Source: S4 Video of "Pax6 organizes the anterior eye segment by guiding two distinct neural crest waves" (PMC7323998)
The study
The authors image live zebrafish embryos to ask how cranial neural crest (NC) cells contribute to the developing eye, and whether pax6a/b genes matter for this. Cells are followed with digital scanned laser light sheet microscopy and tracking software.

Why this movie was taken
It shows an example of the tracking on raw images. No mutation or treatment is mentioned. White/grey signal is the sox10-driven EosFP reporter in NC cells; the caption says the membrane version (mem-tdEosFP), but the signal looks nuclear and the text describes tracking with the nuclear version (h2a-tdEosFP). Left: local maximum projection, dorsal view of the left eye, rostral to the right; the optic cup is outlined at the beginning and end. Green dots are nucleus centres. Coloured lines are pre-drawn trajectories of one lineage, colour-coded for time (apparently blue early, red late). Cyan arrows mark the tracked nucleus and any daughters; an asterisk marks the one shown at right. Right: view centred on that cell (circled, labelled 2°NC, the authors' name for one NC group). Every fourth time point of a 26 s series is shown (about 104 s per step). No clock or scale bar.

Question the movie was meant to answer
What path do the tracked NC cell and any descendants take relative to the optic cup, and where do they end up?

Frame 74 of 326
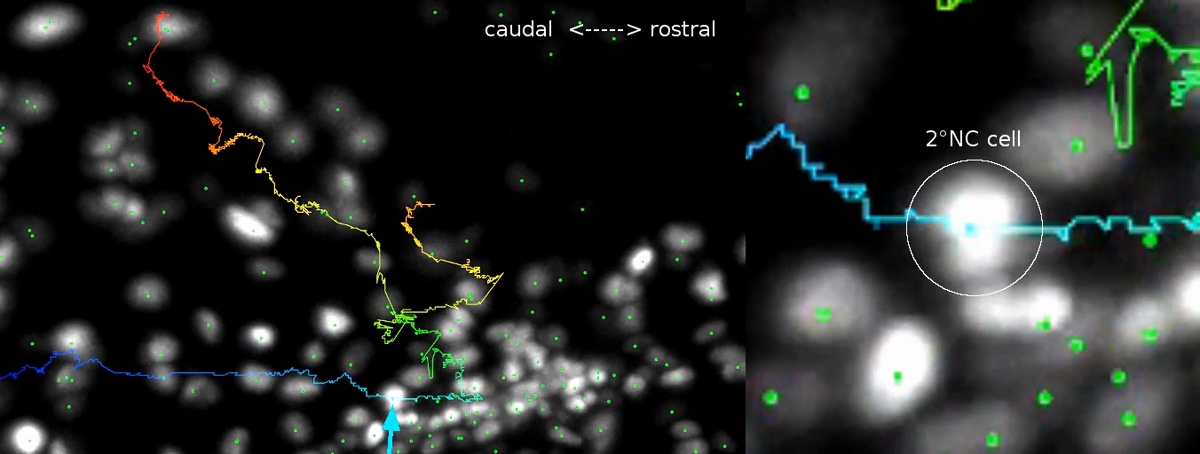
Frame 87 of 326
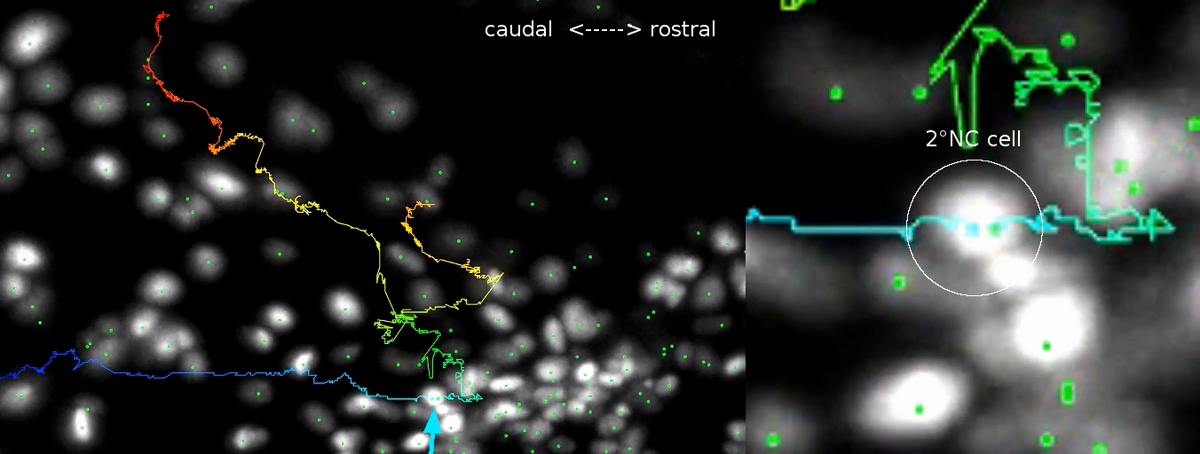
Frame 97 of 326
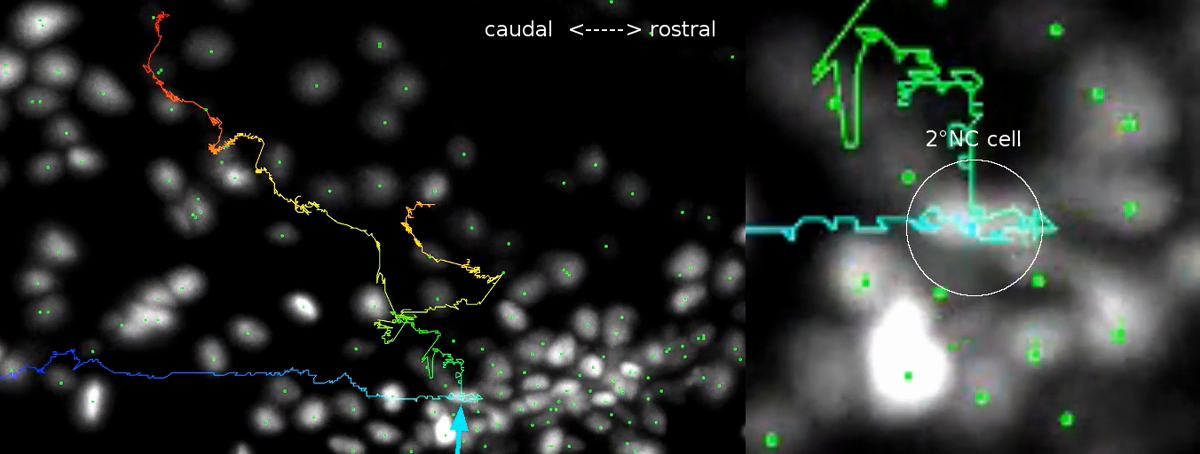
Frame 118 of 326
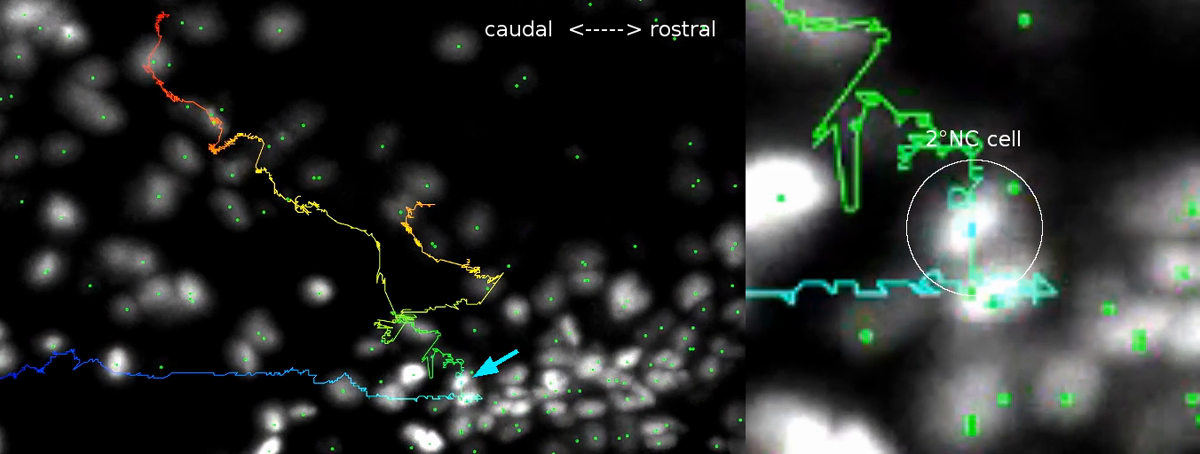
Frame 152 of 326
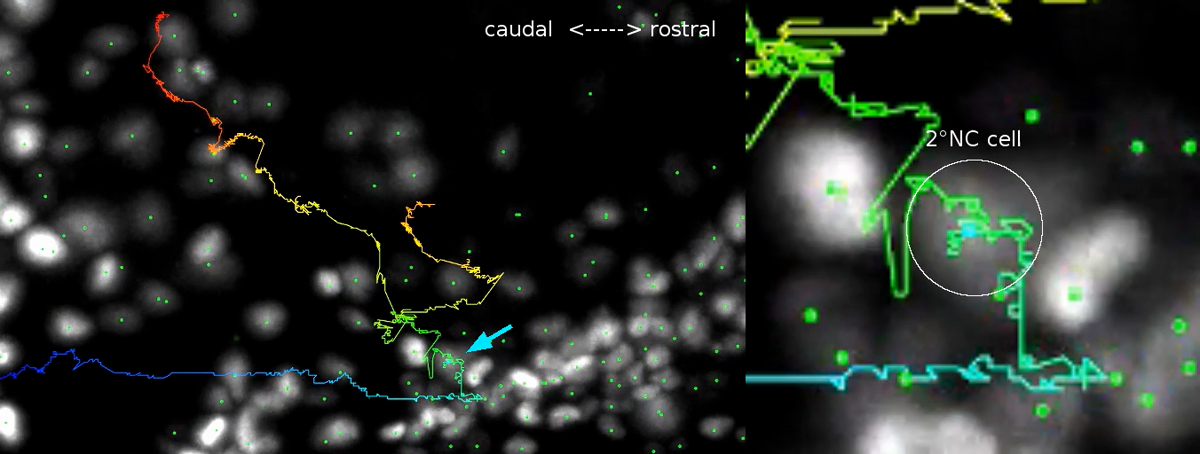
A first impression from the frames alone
The turn toward the cup could hide an unannotated division or a swap between two nuclei. Seen: the marked nucleus is compact and bright at 103 and elongated mediolaterally with two detected centres at 111. At 118 two bright bodies lie along that same axis, the lateral one carrying the mark. The lateral one is faint by 119, while the medial one stays bright. The track crosses the gap as one straight segment. Inference: elongation followed by separation on the same axis fits a division, with one daughter left out of the lineage. A bright neighbour was already closing in, so crossing cells or a switched link explain it too. The whole lateral turn depends on this link.

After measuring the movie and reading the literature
Probably two passing nuclei, not a hidden division
In the one cell examined, two nuclei that were already separate touch and part again just where the track turns toward the eye; this explains the apparent split better than a missed division does, but the two-dimensional movie cannot prove that the track stays on the right nucleus.

The decisive test could not be run. Identity through the contact needs the 26 s three-dimensional stacks, which are not supplied, and my automated division search found no clean division to serve as a positive control. What follows concerns one event in one tracked cell of one embryo.

A secondary neural crest nucleus travels rostrally and then turns toward the optic cup. The first reader asked whether the turn hides a missed division or an identity swap. The described appearances are real: the marked nucleus rounds and brightens at 107, becomes a narrow mediolateral bar at 109-112 and has two detected centres at 111; two bright bodies lie mediolaterally at 118; the lateral, marked one fades at 119.

Following the neighbour changes their meaning. A second bright nucleus sits caudal to the marked one and is resolved before contact. The gap falls from about 27 pixels at 108 to 15 at 115, the two fuse in projection at 116-117, and two bodies of similar size and brightness separate at 118. Two enter and two leave. A division would need a third bright body, which is not seen, although a dim patch medial to the pair is a weak candidate. The bar also rounds up at 114 without giving a pair. One other pair in the field fuses and parts in a similar way.

A swap is harder to dismiss. Displacements scarcely favour either link. By eye, the brighter nucleus remains the lateral part of the fused blob, and the axis of the marked body is 62 degrees at 114 and 47 at 118. Against this, a saturated fit at 117 makes the lateral part the dimmer one, the lateral axis shifts again at 121-122, and the medial body's 15-18 degrees was measured on a clipped outline. The straight segment looks like a merged detection letting go: the mark sits within the merged object and steps 46 pixels laterally, one of ten steps of 40 or more among 137. The fade coincides with raised whole-field change, but few distant nuclei dim strongly, so a change of displayed depth is only a suggestion.

Two cells passing, with no division and the correct link, is the likeliest reading (0.68); a swap is possible (0.2), and a division less so (0.12). The passages and tracking figures I read do not discuss this moment. The paper relies on manually corrected tracks, and the EmbryoMiner authors say dense tissue needs such correction. Photoconverted cells support the population conclusion without this link. What remains is an ordinary tracking ambiguity in one example.

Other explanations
1. Swap of N1 and N2 at 115-119 (about 0.2). For: the fused blob, near-equal displacement costs, the medial body carrying on rostrally as N1 had been doing, and dimming of the marked body at 119. Against: the view by eye at 116-117 and the axis at 114 and 118. Not excluded.
2. Unannotated division of N1 (about 0.09). For: rounding and brightening at 107, a thin bar at 109-112, two bodies of similar size at 118. Against: N2 accounts for the second body; a third bright body would be needed after 117 and none is seen; the bar rounds up at 114 with no pair; a mediolateral metaphase plate would be expected to part rostrocaudally (established knowledge). A nucleus at (548,381) also brightens and turns as a bar at 111-113 without a clear split. Weak point: a dim body medial to the pair, present as a diffuse patch from about 113-115 and brighter by 118 (lump maximum 117 at 113, 175 at 118), could be a displaced N2.
3. Division of N2 (about 0.03). It is bright and round at 108-111, but no extra body is seen.

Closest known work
PMC5929571 (EmbryoMiner; passages opened) is nearest; the paper's cited tracking framework appears to be this one. Same: zebrafish neural crest light-sheet tracks, and the statement that tracking in dense tissue needs manual correction. Differs: does not address this cell. Left as new: only that this one displayed link is ambiguous, which is not a biological result.
PMC9214262 (trunk neural crest; passages opened): leader cells divide asymmetrically while migrating. Relevant only to the disfavoured division reading.
PMC4101823 and PMC7266958: search openings only, background.

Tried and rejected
The automated division search gave 13 candidates and no clean split among the ten displayed, so there is no positive control and 'no division detected' is not used as evidence. The annotated branch points (198, 229-230, 253) are dim and showed no clean mitosis either. Gaussian fits through 116-117 are degenerate through saturation and overlap. Peak offsets printed in a check used a wrong circle centre and were replaced by a check. The orientation argument is weaker than it first looked: fused frames 115 and 117 do not fit a smooth series, and the medial body is clipped. Frames 41-48 are exact freezes; 107-119 are not. Raw stacks between movie frames are not available.

